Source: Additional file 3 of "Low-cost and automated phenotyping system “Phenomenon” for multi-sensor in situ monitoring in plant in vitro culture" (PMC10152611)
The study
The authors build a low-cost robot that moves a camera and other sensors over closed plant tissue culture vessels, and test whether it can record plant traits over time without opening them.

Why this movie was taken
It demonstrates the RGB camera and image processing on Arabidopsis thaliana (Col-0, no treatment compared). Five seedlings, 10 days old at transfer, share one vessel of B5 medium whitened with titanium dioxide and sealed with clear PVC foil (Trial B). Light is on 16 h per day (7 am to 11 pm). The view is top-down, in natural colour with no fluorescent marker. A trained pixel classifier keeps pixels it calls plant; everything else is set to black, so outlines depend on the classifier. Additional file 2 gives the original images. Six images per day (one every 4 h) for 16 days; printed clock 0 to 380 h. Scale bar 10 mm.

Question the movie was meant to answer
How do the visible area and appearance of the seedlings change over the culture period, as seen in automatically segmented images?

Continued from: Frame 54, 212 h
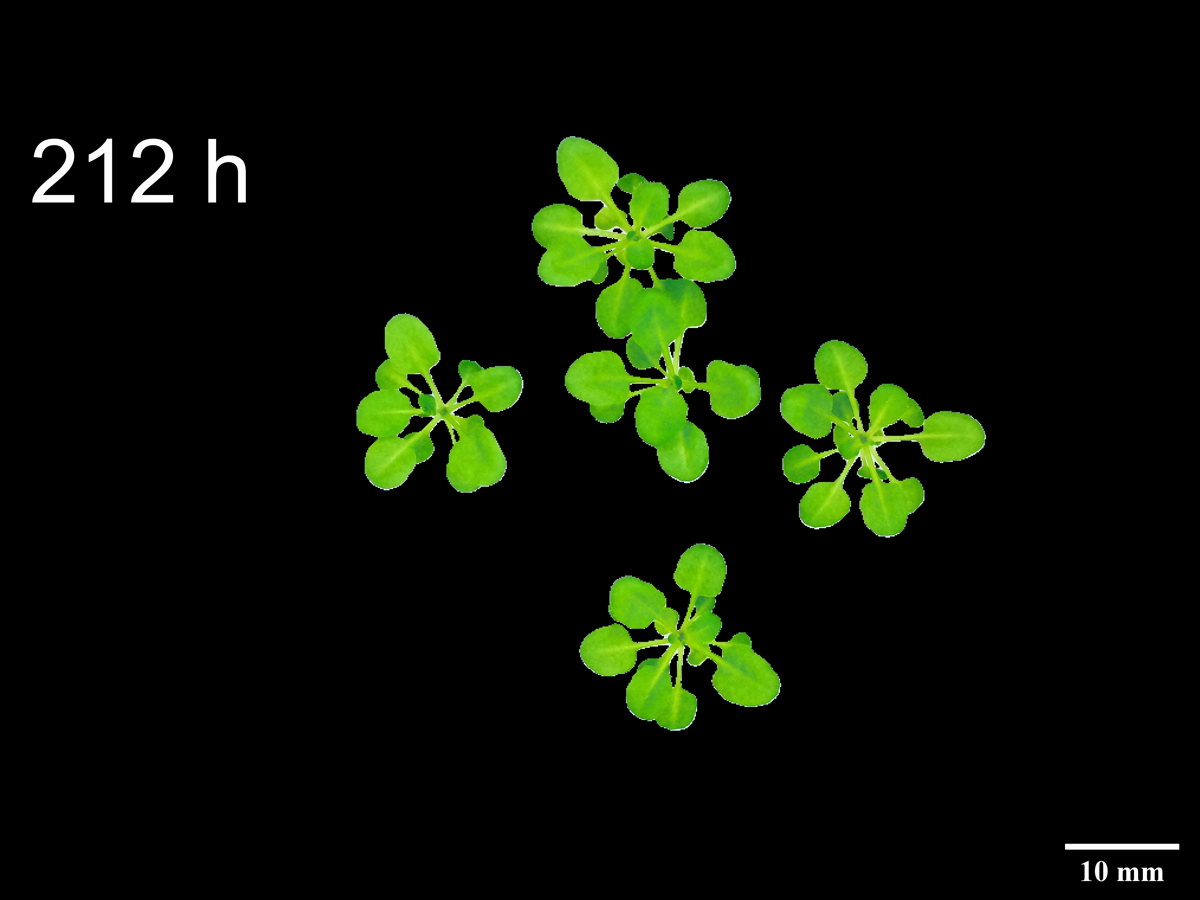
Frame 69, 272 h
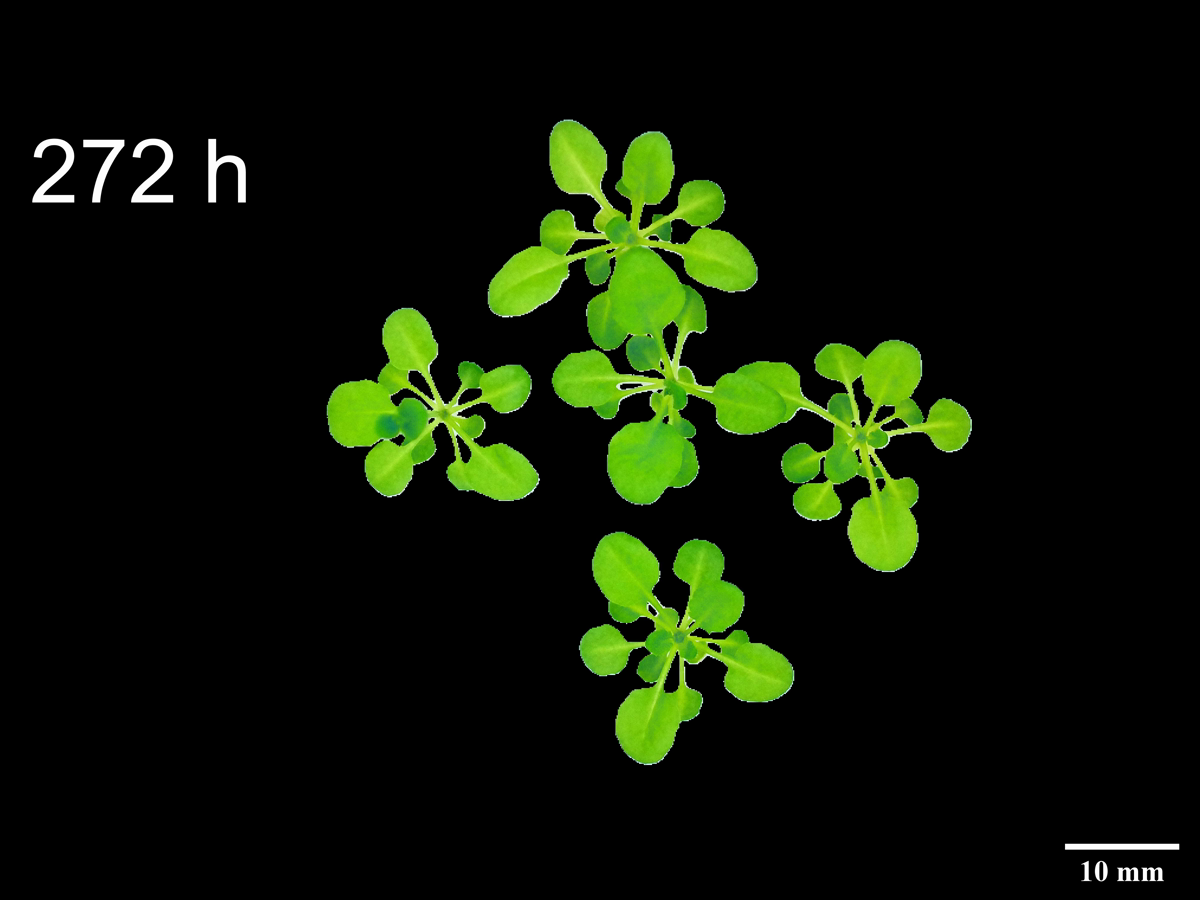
The rosettes are adding area mainly in recently initiated leaves, while the older round leaves hold their size. Longest spans rise from about 17–18.5 to 20–24 mm, and the gain persists when the same time of day is compared, so it is true growth. The newest large blades are broader, longer ovals on extended petioles, probably still expanding by cell enlargement on sugar from the established canopy.

The left rosette is probably beginning to bolt, when internodes that stayed short start to elongate. Its two youngest leaves stand to one side of the apex, over the base of an older blade, and lose focus by 260–272 h while the leaves below stay sharp, so they have risen toward the camera. The unsegmented images show a short stalk joining the pair to the rosette centre by 228 h. This rosette, with no neighbour touching, has widened least, possibly because growth is shifting to the stem. No flower buds can be made out. In the other rosettes small leaves still emerge close to the centre.

Plants now overlap through the whole daily cycle: the central and right-hand blades stay overlapped even through the latest night, so leaf raising no longer separates them. A large central-rosette leaf reaches almost to the apex of the seedling farthest from the scale-bar edge, covering one of its blades. Local shading is likely and could promote petiole elongation, as shade does in Arabidopsis, but normal leaf development would look the same. No yellowing is visible.

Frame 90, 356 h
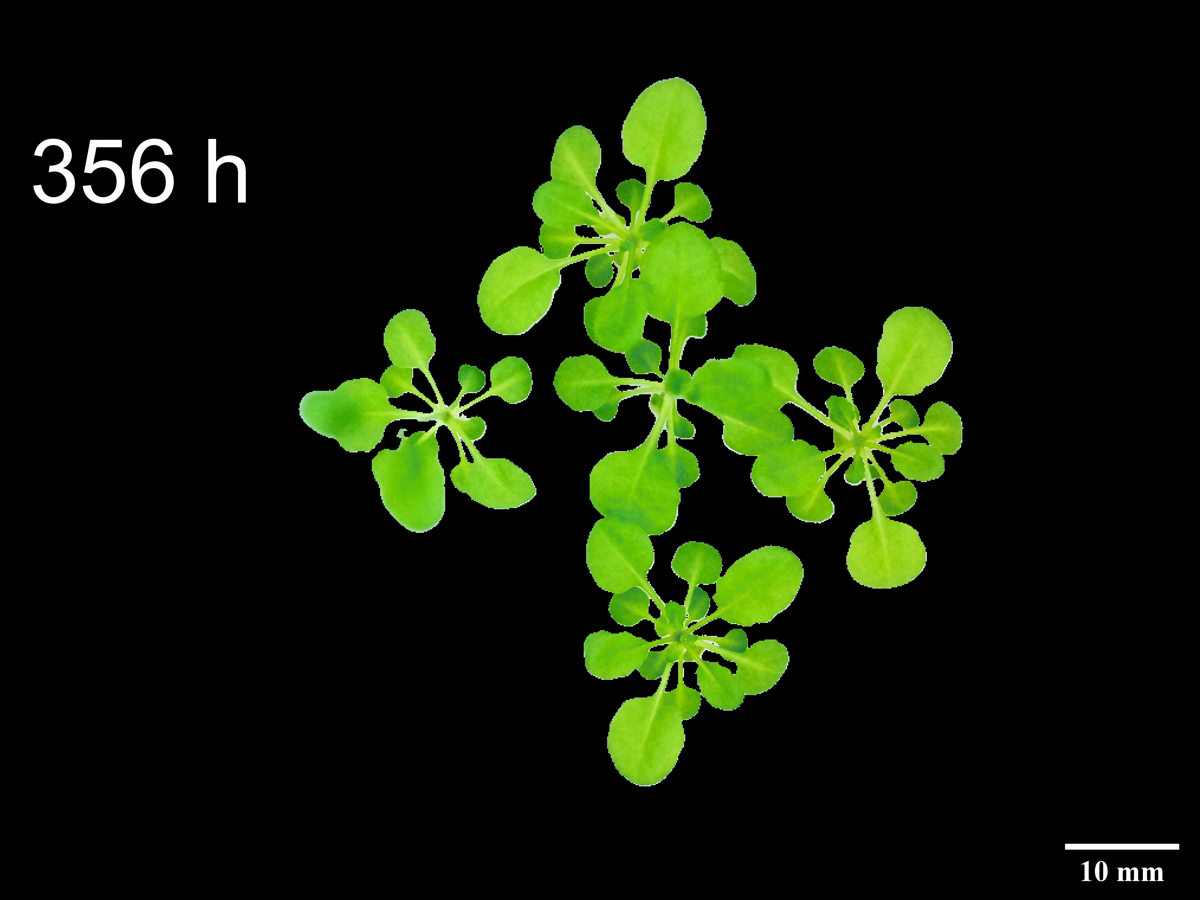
Two rosettes are now probably bolting, while the others keep converting young leaves into large canopy blades. In the left rosette a stem, hardly kept by the classifier but visible as an out-of-focus stalk in the unsegmented images, has carried its two youngest leaves up and outward. The outer of them now lies about 9 mm from the rosette centre and both are blurred, while the basal leaves stay sharp and barely grow. In the central rosette a compact cluster of small organs has risen from the apex with a young blade beside it, and blurs as it climbs. These are probably a young inflorescence with its upper leaves, as expected of a long-day plant in 16 h light, but buds cannot be resolved.

The central shoot tip sways daily: it leans about 3.5–4 mm to one side in the first dark frame of the two latest nights and stands back over the apex at first light. Arabidopsis inflorescence stems are known to modulate their swaying over 24 h in the same 16 h photoperiod (PMC7151594). Among leaves, the youngest large ones still foreshorten around the dark period, while mature blades barely move.

Longest spans rise from about 20–24 to 22–28 mm, and crowding now joins four plants. Blades pointing away from neighbours have enlarged too, so contact alone does not explain the growth. The central rosette overlies a scale-bar-edge blade through day and night. New leaves of the right-hand and scale-bar-edge rosettes have toothed margins, typical of the adult phase. There is no clear yellowing.

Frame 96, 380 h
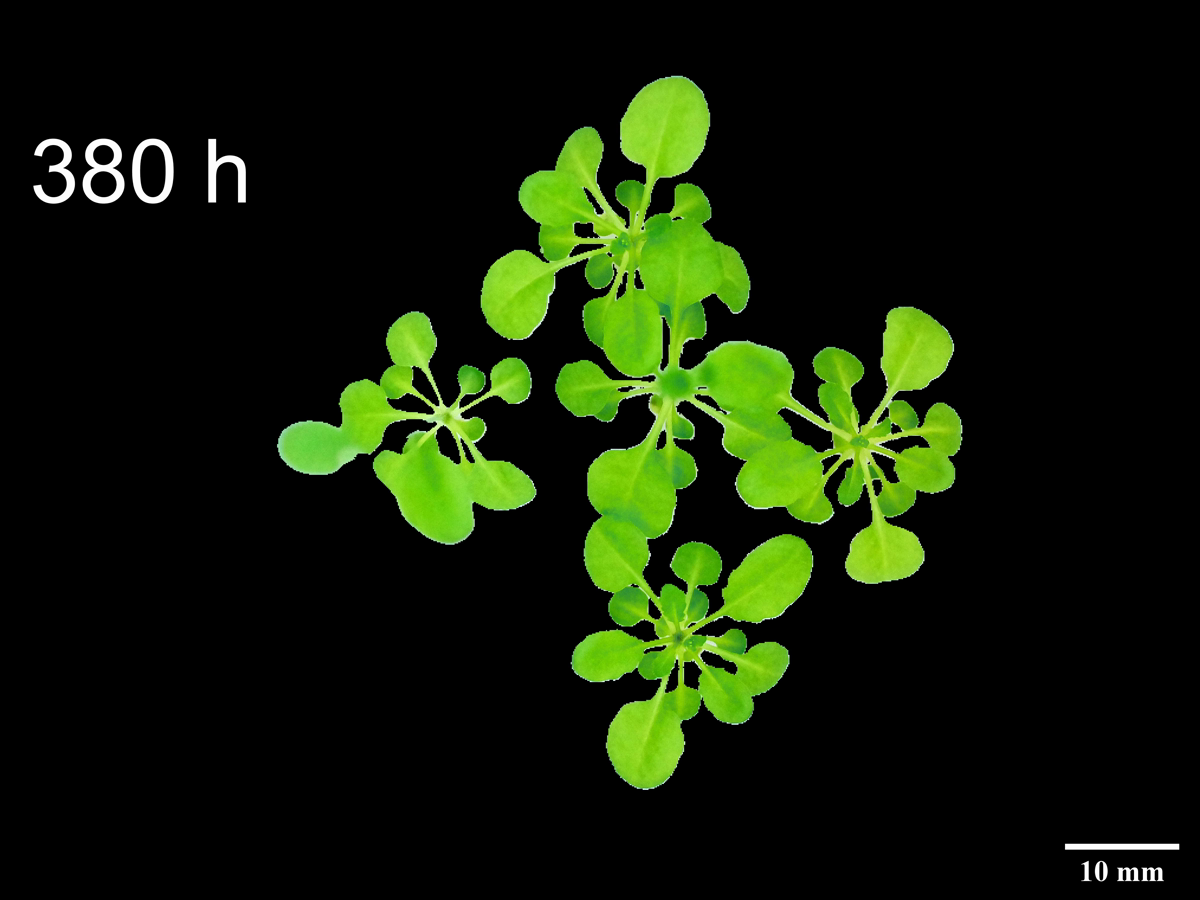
The two probable bolts keep lengthening at the end of culture while the other rosettes still add canopy. In the central rosette the raised cluster leans through the day, lies about 5 mm from the apex on its visible stalk at the start of the last night, and stands over the apex again, more blurred, at first light. The swing has repeated for three days and widens, as expected if the stem lengthens. The young blade beside the cluster shifts too and exposes an older leaf's petiole; its blur suggests that it is also raised. The cluster is probably an inflorescence with upper leaves, but no open flower is visible.

In the left rosette, now about 23 mm across, the outermost blade looks detached because the classifier drops the out-of-focus stem that carries it. That stem has moved the blade outward, so much of this plant's widening is not rosette growth. Another raised blade has broadened and covers part of its neighbour.

Because 356 and 380 h fall at the same point of the light cycle, daily posture explains less of the gain. In the seedling farthest from the scale-bar edge, an inner leaf has extended beyond the older blade beneath it, probably by cell expansion and petiole elongation. No stem is visible in the three other plants, so the five do not change phase together; such asynchrony is known even in uniform Arabidopsis populations (PMC11449079). Mature blades barely change and leaves stay green. Increasing overlap makes projected area a progressively lower estimate of leaf area.

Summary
Each Arabidopsis rosette enlarges by sequential leaf turnover. The apex initiates leaves, which probably grow by division and then cell expansion, and lengthening petioles carry their blades outward. Over the first 24 h, leaf repositioning nearly masks growth, although area compared at the same time of day already rises about 14%. By 76 h the rosettes are clearly wider, and by 152 h younger leaves form most of the canopy while the old round blades hold their size. Longest spans rise from about 9–10 mm at 0 h to 20–24 mm at 272 h and 22–28 mm by 356 h, with small gains to 380 h.

A daily movement runs over this growth. Young leaves draw in around the dark period and spread in the light, probably through unequal petiole expansion, while mature blades barely move. Enlargement brings the plants into contact: the first touch comes at about 116 h, some overlaps persist through the night by 272 h, and four plants are joined by 356 h.

Late in the culture two plants probably bolt. The left rosette's youngest leaves rise out of focus by 260–272 h on a stem, and the central rosette raises a compact cluster by 356 h. Leaves remain green and no open flower appears.

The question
The movie answers most of it. Total visible area rises about sevenfold, from about 165 to 1,130 mm². Compared at the same time of day, it grows about 15% per day over 0–72 h, 25% over 72–144 h, and then more slowly, to about 5% over 288–360 h. The late slowing mixes real slowing, overlap and the move from flat leaves to upright stems. Small round blades give way to larger ovals on long petioles, then to some toothed leaves, without clear yellowing or wilting. Short-term area is less reliable, because leaves move daily and lighting darkens all plants each night. By 356–380 h four merged plants cannot be measured separately by simple outlines. The classifier also drops most of the left rosette's thin stem, so its raised blade looks detached and the change of phase is easy to miss without the original images.

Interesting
1. Daily movement fades with leaf age. In the kymograph, one scale-bar-edge blade advances in roughly 24 h waves from about 212 to 290 h, then steadies, while an older leaf beside it stays nearly fixed. Rhythmic petiole expansion may end as growth ends. I am fairly confident of the rhythm but less so of the cause, because the steadying coincides with contact by the central rosette. Tracking leaves of known age on isolated plants, in constant light and in clock mutants, would separate these.

2. The central rosette's raised shoot tip leans 3.5–5 mm to one side in the first dark frame of three successive nights (324, 348, 372 h) and stands over the apex at each first light (332, 356, 380 h). I am confident of the swing and fairly confident that it is a bolt. Inflorescence stems are known to modulate circumnutation over 24 h in 16 h light (PMC7151594), but light direction or a heavy tip could contribute, and images every 4 h would miss faster loops. A side view at short intervals, in light-dark cycles and then constant light, would test it.

3. Leaves become slightly paler through the culture, even relative to the unchanging medium in the original images, and the segmented version exaggerates this. Chlorophyll may be diluted as cells expand, or fall with leaf age or the change of phase; nearness to the camera could also contribute. My confidence is low. Extracting chlorophyll by leaf age, in bolted and unbolted plants with a colour standard in view, would test it.

